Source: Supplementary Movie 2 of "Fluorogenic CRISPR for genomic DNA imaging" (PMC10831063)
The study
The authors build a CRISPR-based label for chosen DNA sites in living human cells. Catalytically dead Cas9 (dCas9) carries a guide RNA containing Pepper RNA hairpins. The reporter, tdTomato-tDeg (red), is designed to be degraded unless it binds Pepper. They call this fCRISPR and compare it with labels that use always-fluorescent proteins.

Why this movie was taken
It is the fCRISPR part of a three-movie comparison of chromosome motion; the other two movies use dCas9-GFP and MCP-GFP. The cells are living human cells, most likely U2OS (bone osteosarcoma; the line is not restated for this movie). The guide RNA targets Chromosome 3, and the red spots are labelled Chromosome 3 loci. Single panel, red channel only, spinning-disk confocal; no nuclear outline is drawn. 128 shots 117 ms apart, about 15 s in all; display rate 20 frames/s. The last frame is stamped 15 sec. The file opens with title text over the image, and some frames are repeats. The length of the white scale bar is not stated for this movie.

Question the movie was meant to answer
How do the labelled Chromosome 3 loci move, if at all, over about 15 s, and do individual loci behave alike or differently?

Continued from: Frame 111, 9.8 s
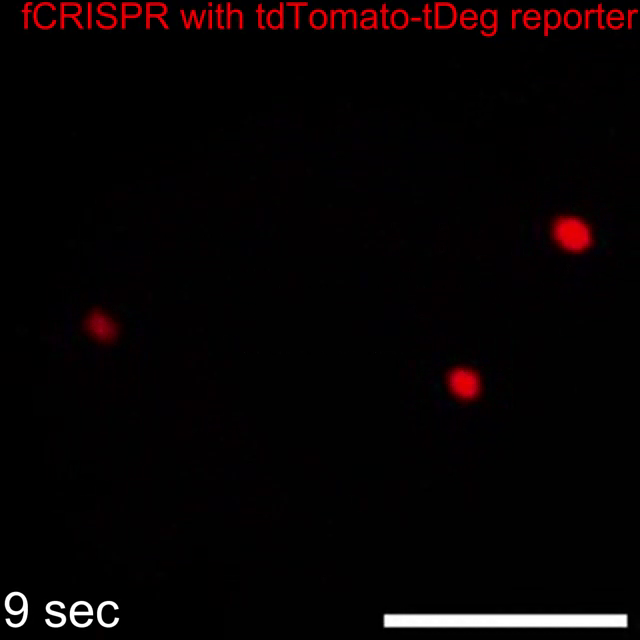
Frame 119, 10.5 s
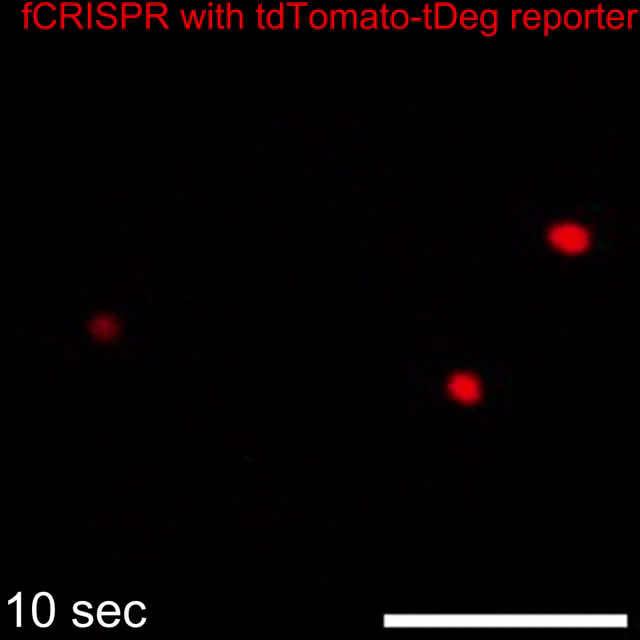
The round Chromosome 3 locus, the strong copy farther from the faint one, leaves its compact oval and turns. Its outline broadens, then its long axis flattens over the last few exposures as the end nearer the faint copy tapers and swings toward the elongated copy's side. This second reshaping strengthens the case that this locus, too, contains flexible chromatin or still-linked sisters, though tilting in depth could look alike.

The elongated copy, now short, reshapes on its own schedule: it stretches and flattens, rounds up, narrows into an oval, then shortens in the last exposure with a slight dent in its edge. Both strong copies finish displaced in a similar direction by roughly an eighth of their width, reached at different times, so local motion is needed even if drift contributes.

The faint copy shifts slightly toward them and dims further, to roughly half the signal it had at 4.5 s. The elongated copy's displayed signal has fallen by about a fifth over the same time, and the round copy's slightly. A fade shared by separate loci suits gradual photobleaching better than reporter leaving one copy, with focus adding flicker at the faint one.

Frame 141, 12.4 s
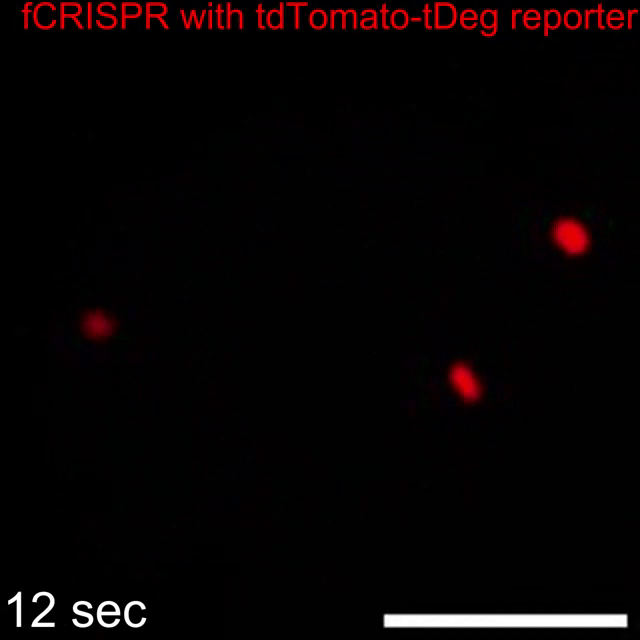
The elongated Chromosome 3 locus, the strong copy nearer the faint one, extends again, so its spell as a short oval was a passing state. It first bends briefly with a notch on the side facing the round copy, then draws into a compact oval for most of a second. Over the last half second or so it narrows and lengthens into a slightly bent rod. The end nearer the faint copy reaches outward most while the other nearly holds, the same end that led the first abrupt stretch. One end of a flexible segment, or one of two linked sisters, could be jostled outward; tilting in depth remains possible. The rod is thinner than earlier ones, partly because the fading label trims its dim edges.

The round copy meanwhile rounds up from its flattened shape, then becomes a short oval. The faint copy moves away from both by about a quarter of its width, mostly in one exposure, and stays there, its clearest net travel. It briefly stretches and dims before partly recovering, so focus probably varies on top of the slow fade. The strong copies do not share its step, which argues against drift, although nuclear deformation could contribute.

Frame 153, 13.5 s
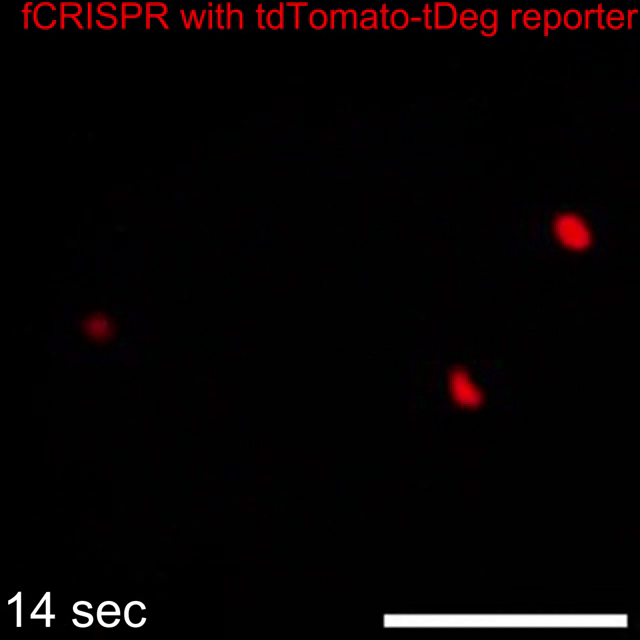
The elongated Chromosome 3 locus, the strong copy nearer the faint one, keeps flexing and folds much as it did before its compact spell. Its rod first shortens and thickens. A notch then opens on the side facing the round copy, with the bulk at the end farther from the faint copy. The locus straightens, its far end thins to a tip, and within about two tenths of a second it bends again with its notch on the same side and its bulk back at the far end. Linked parts changing angle or depth would explain this quick exchange better than label unbinding and rebinding. The notch has now returned to this side in many separate folds, which favours a constrained hinge, although the earlier bud on that side shows that other arrangements occur.

The round copy stays a compact oval that rounds up and lengthens again. The strong copies finish farther apart by nearly a third of a spot width, mostly through the elongated copy's step, which simple drift cannot produce; independent chromatin motion or nuclear deformation could. The faint copy briefly stretches and dims but barely travels.

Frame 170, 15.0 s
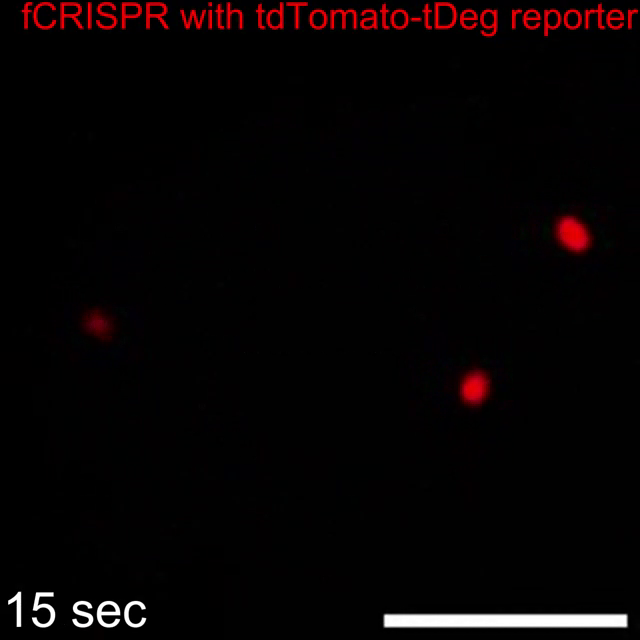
The elongated Chromosome 3 locus, the strong copy nearer the faint one, ends the movie by collapsing from a bent shape into a compact oval. Its bulk first shifts to the end nearer the faint copy, leaving a dim tail. The label then straightens and bends again with its notch facing the round copy, before the tail disappears within about one exposure. The locus's total displayed signal hardly drops as the tail goes, so folding of linked parts is likelier than label loss, although saturation makes this a rough test and tilting in depth remains possible.

The compacted locus finishes with its axis tilted opposite to the round copy's, so shared optical blur cannot set both shapes. Its centre shifts about a third of a spot width, largely undoing the strong copies' recent separation. The round copy only rounds up and lengthens again, and the faint one dims slightly without clear travel.

Over about 15 s, the copies jiggle and flex on separate schedules, and each ends within about a tenth of a spot width of where it began, consistent with tethered chromatin. The elongated copy flexes far more often, but lasting mobility differences remain unproven. All three have faded, most simply by photobleaching.

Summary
DCas9 and its Pepper-bearing guide RNA hold tdTomato-tDeg at a Chromosome 3 site. Unbound reporter should be degraded, so the loci stand out from dark surroundings, though display contrast may hide a weak pool. Three loci stay visible throughout, but all fade.

The title covers one held exposure; motion is sampled only once the clock runs. The elongated strong copy, nearer the faint one, stretches into a bent rod (clock 2 s), folds with a notch (3 and 4 s), briefly shows two lobes (5 s) and becomes almost round (9 s). It then extends and folds again before ending as a compact oval (15 s). The round strong copy changes less, sending out one narrow tip (9 s) that retracts. The faint copy makes small shifts. Thermal jostling and ATP-dependent activity, restrained by the chromatin polymer, probably drive this motion, but nothing here separates them.

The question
The movie answers this partly. The loci jiggle by fractions of a spot width: none strays more than about a quarter of a strong spot's width from its mean position, and each ends within about a tenth of a spot width of its start. Mean-squared displacement grows much less than in proportion to time, as expected for tethered chromatin; subdiffusive motion is known for human chromosome 19 loci (PMC10022681). Exposure-to-exposure steps of the three copies are almost uncorrelated, so drift is minor.

The copies differ in flexing more than in range. The elongated copy is clearly oblong in about 60% of distinct exposures, the round one in about 2%, and its centre jitters roughly 1.5 times as far per exposure, partly because its shape changes. Over about 5 s all three travel similar distances. Three copies, one short movie, saturated spots and no nuclear outline cannot establish lasting mobility differences or measured confinement.

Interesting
1. Both strong loci may contain linked parts: one folds repeatedly (from 3 s), the other stretches at 9 s. These could be sister copies, which in other human cells split transiently during interphase while cohesion persists (PMC10425840), or one flexible segment. I am fairly confident of the reversible reshaping, but not of its cause. Unsaturated 3D super-resolution imaging with a cell-cycle marker, before and after replication, would test it.

2. The two-lobed extension built up over about three exposures (clock 5 s) but mostly closed in one, which may reflect elastic recoil. My confidence is low, since tilting could mimic it. Fast volumetric tracking, with fixed-cell controls and ATP depletion, could separate recoil, tilt and active motion.

3. All three copies fade: from the early to the last exposures, displayed signal falls by nearly half at the faint copy, about 30% at the elongated one and over 10% at the round one, where saturation hides most loss. The diffuse nuclear signal of the always-fluorescent labels also fades over 15 s in the comparison movies, so photobleaching is the likeliest cause, with focus adding flicker. Unsaturated z-stacks taken at different light doses would separate bleaching from reporter leaving the guide RNA.

